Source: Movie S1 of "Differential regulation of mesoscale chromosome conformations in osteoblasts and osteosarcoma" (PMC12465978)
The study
The authors label one large region of chromosome 19 in living human osteoblasts (hFOB1.19) and osteosarcoma cells (U2OS), film it in interphase nuclei, and ask how its overall shape is organised and what controls it.

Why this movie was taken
It is the osteoblast example in the basic time-lapse description of the two cell types; no drug or knockdown is mentioned. The cell stably expresses CRISPR-Sirius: nuclease-dead Cas9, a guide RNA carrying PP7 hairpins, and GFP-tagged PP7 coat protein. The guide targets about 836 repeats across about 17 Mb of the long arm of chromosome 19 (C19q). Green (false colour) is GFP marking C19q; the rest of the nucleus has no separate marker. Single panel, cropped close to the signal. Each frame is a 2D projection of 10 z-slices 0.25 µm apart. The recording covers 70 min in 8 frames, so about 10 min apart (inferred); playback 3 Hz. No clock or scale bar is visible in the supplied frames.

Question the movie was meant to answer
How do the overall shape and the internal arrangement of labelled C19q behave over 70 min in an osteoblast?

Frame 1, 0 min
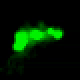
In this osteoblast's interphase nucleus, the labelled long arm of chromosome 19 lies as a bent, extended body. It is a single DNA fibre, wrapped on nucleosomes and folded into loops and domains by cohesin, by attraction between chromatin of similar type, and by contacts with nuclear structures; chromosome 19 is known to be unusually gene-rich and usually sits toward the nuclear interior. Dead Cas9 binds the repeats without cutting, and its guide's hairpins gather GFP-tagged coat protein, so GFP reports where roughly 17 Mb of this arm lies.

C19q is now divided into three dense clusters along an arc: a large elongated one at the bend, a compact one in the middle, and an irregular one at the far end. Weaker GFP bridges them, as expected if chromatin with fewer repeats, or more loosely folded, connects them. Much fainter signal beyond the large cluster could be sparse chromatin or unbound coat protein. Brightness combines repeat spacing with compaction and z-overlap, and the cluster interiors look saturated, so their finer folding is hidden.

One time point cannot show whether this arrangement is stable. The movie tests whether the arm keeps its bent outline over 70 min while its clusters shift, merge or split within it.

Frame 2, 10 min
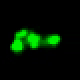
C19q keeps its bent, elongated outline and the order of its clusters, but rearranges its chromatin within that outline. The large mass at the bend resolves into a compact end cluster and a smaller lobe at the corner, joined by a narrower GFP-bright neck. The middle cluster extends toward the inside of the arc, while the irregular far cluster becomes more compact and rounded, with a dimmer bridge between the two.

Neighbouring domains of the fibre probably slide and refold by thermal and ATP-driven motion, while chain connectivity and nuclear contacts limit how far they travel. Cohesin loops are known to turn over within minutes to tens of minutes and could contribute, but this movie does not label them. A slight tilt of the nucleus could also separate lobes that overlapped in projection. The faint surrounding signal has largely gone, so bleaching or a focus change may explain part of the dimmer bridge.

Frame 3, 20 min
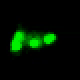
C19q draws its two ends closer together and redistributes chromatin among its clusters, keeping their order along the arm. The corner lobe settles back against the end cluster, and the neck between them fills into one dense rod, so the split seen at 10 min was reversible. The middle cluster shrinks to a compact core on the inside of the arc; its outer part is now only weak GFP. The far cluster moves toward it without merging, closing about a fifth of their spacing and shortening the arm slightly.

The dimmed outer part of the middle cluster probably loosened or moved in depth, since neither neighbour clearly gains that mass. The far cluster shifts while the rod's end stays nearly in place, so simple drift of the nucleus cannot explain the change; relative motion of linked domains fits better, though a tilt could also foreshorten the arm. Only a small patch of faint signal returns, beyond the rod's corner, so bleaching, depth and focus all remain possible reasons for its earlier loss.

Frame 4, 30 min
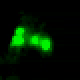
C19q folds into a tighter arch as its far end swings toward the inside of the bend, still without merging or changing cluster order. The far cluster closes on the middle one by roughly a quarter of their spacing, and the bridge between them brightens, so the linking chromatin has probably compacted or now overlaps in projection. The middle cluster keeps nearly its old distance from the rod, and the rod keeps its tilt while its two lobes become distinguishable again.

The middle-to-far segment turns by about 40°, the rod-to-middle segment by only about 10°, so in-plane rotation of the nucleus cannot explain the fold, though an out-of-plane tilt could contribute. The linker between the middle and far clusters probably acts as a flexible hinge, while shorter-range folding holds each cluster together. The rod and middle cluster also move together the opposite way, which could be partly nuclear drift.

Faint signal around the whole arm now covers more area than at 0 min, so its loss at 10 min was not simply bleaching; depth, focus or display level fits better. That rise hardly brightens the gap beside the rod, so it accounts for little of the far bridge's gain.

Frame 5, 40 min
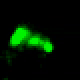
C19q partly reverses its tightening: the far cluster moves back out from the middle one, regaining most of the spacing lost by 30 min, and the order of clusters is still unchanged. It retreats along nearly the same line, so the linker lengthens more than it pivots, and it shows as a narrower but still GFP-bright thread. This thread stays bright although the faint surrounding signal has dropped, so it is probably real linking chromatin and not background.

At the other end, the rod's two lobes become indistinguishable again. The rod leans over and broadens toward the middle cluster, narrowing the gap to it, while the middle cluster flattens along the arm. Because one linker lengthens as the other gap closes, drift or in-plane rotation of the whole nucleus cannot explain both; out-of-plane tilt could contribute. The arm probably behaves as tethered domains fluctuating around a preferred bent shape, not compacting steadily.

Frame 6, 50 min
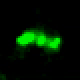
C19q opens its bend and straightens into a shallower arch, keeping all three clusters in order. The rod swings down toward the arm's axis while the line through the middle and far clusters turns the opposite way; the centre-to-centre spacings change little. All three clusters also shift together by a similar amount, most simply from movement of the nucleus or cell. The opposite turns cannot come from in-plane rotation, but a tilt about the arm's long axis could flatten the arch. Tilt alone fits less well with the middle cluster, which narrows along the arm and lengthens across it.

The linkers also exchange states. GFP between the rod and middle cluster brightens, while the distinct thread to the far cluster becomes broader and dimmer, and the far cluster turns irregular, extending a lobe on its outer side. Probably local chromatin loosens and regathers while chain connectivity preserves the order. The preferred bend I proposed must therefore be a loose one.

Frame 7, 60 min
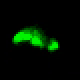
C19q stretches mainly at one joint: the rod and middle cluster shift together away from the far cluster, which moves much less. The spacing between middle and far clusters grows by roughly 40%, while the rod and middle cluster come nearly into contact. The rod leans further, almost into line with the other clusters, so the arm is at its straightest so far. The order is unchanged and the arm is longer end to end than at 50 min.

The far linker fades to a very weak trace, with a short GFP-positive extension from the middle cluster pointing along it. The DNA is most likely intact, with its few labelled repeats spread too thinly, or lying too far out of focus, to register strongly. The far cluster loses about 40% of its GFP at the same time, while the middle cluster loses none, so the far end has probably moved partly out of the imaged depth. General dimming adds to this, since the faint surrounding signal drops too, but weak GFP persists along the outer side of the rod and middle cluster.

Whole-nucleus drift cannot lengthen one spacing and shorten the other. A tilt that lowers or raises the far end could explain the fading and some change in projected length, so true stretching of the far linker is likely but not proved.

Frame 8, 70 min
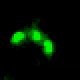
C19q returns to a pronounced arch as its middle cluster shifts toward the outside of the bend, while the two end clusters stay almost the same distance apart. The far linker shortens and regains GFP as a diffuse bridge, supporting an intact fibre whose labelled chromatin was thinly spread or out of focus at 60 min. The far cluster lengthens, turns along the descending limb and regains nearly all the GFP it had lost.

Meanwhile the rod shortens: its inner portion fades to weak GFP, and the widest gap of the movie opens beside the middle cluster. The rod and middle cluster each lose about a fifth of their GFP as the far cluster gains two-thirds, with the total almost unchanged. Such an exchange between the ends fits the nucleus or arm tilting, bringing the far end back into the imaged depth, at least as well as chromatin loosening in the rod. Either linker can therefore open.

Across 70 min, this osteoblast's arm keeps three clusters in the same order, with GFP linking them in every frame, while the angle between the rod and the far limb ranges from about 100° at 30 min to about 20° at 60 min and back to about 90°. That fits constrained fluctuation of a connected fibre, but one projected example cannot identify the constraints.

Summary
Guide-directed dead Cas9 recruits GFP-tagged coat protein to repeats along C19q, so GFP follows what is most simply one connected chromatin arm, folded in living cells by looping, chromatin attraction and nuclear contacts. In this osteoblast, the arm starts as a hook of three clusters (0 min). The large rod splits into two lobes at 10 min, fills back in by 20 min and partly divides again at 30 min. The far cluster swings toward the middle one by 30 min, then backs away by 40 min along a GFP-bright thread. The arm flattens at 50 min and is straightest at 60 min, when the far linker lengthens by about 40% and both it and the far cluster fade. It arches again at 70 min as the far end regains GFP and the rod shortens and dims. Linked domains probably fluctuate by thermal and ATP-driven motion, held together by chain connectivity and local folding. Nuclear movement, tilt and focus contribute, especially at 60 and 70 min, and GFP from the arm falls by about 40% overall, so late loss of signal need not mean loosened chromatin. No driving force or tether was labelled.

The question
The movie answers partly. C19q keeps three main clusters in the same order, linked by GFP, in all eight frames, so its coarse organisation persists for 70 min. Its shape is not fixed: the angle between the rod and the far limb is about 70° at 0 min, 100° at 30 min, 20° at 60 min and 90° at 70 min. Within it, lobes separate and rejoin (10, 20 and 30 min), and linkers shorten, stretch and change brightness (30, 40, 60 and 70 min). Opposite changes at the two linkers cannot come from in-plane drift or rotation. In other human cells, whole chromosomes marked by photoactivated histone also changed bulk shape only incrementally after early G1 while loci within them reorganised (PMC2903487). Projection, saturation, ten-minute sampling and one unperturbed cell leave true 3D shape, fine folding, typical behaviour and mechanism unresolved.

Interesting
The middle cluster lies slightly inside the line joining the end clusters at 20 min, by under a tenth of their separation, but clearly outside it at 70 min, by a fifth. The arm may lack a fixed hinge. Confidence is moderate for 70 min and low for 20 min, because the earlier offset is near the resolution and tilt could mimic both. Fast 3D imaging with nuclear landmarks would test it.

The rod alternates between one mass and two lobes, suggesting two neighbouring domains that reversibly associate. Confidence is moderate for the change, low for the cause. Unsaturated super-resolution imaging with differently labelled guides could separate the domains; acute cohesin depletion or transcription inhibition could then test mechanisms.

The far cluster loses about 40% of its GFP at 60 min and regains it at 70 min as the rod and middle cluster dim. The ends may be trading depth as the nucleus or arm tilts, which would make some apparent stretching a projection effect. Confidence is moderate; the separate z-slices would test it.

Faint GFP projects outward near the middle cluster at 0 and 70 min, and a separate weak patch lies away from the arm at 30, 40, 50 and 70 min. The projection could be a sparse loop; the patch could be the edge of the other chromosome 19 copy, off-target binding or unbound reporter. Confidence is low. Uncropped stacks, a non-targeting guide and chromosome 19 DNA FISH after fixation would distinguish these.

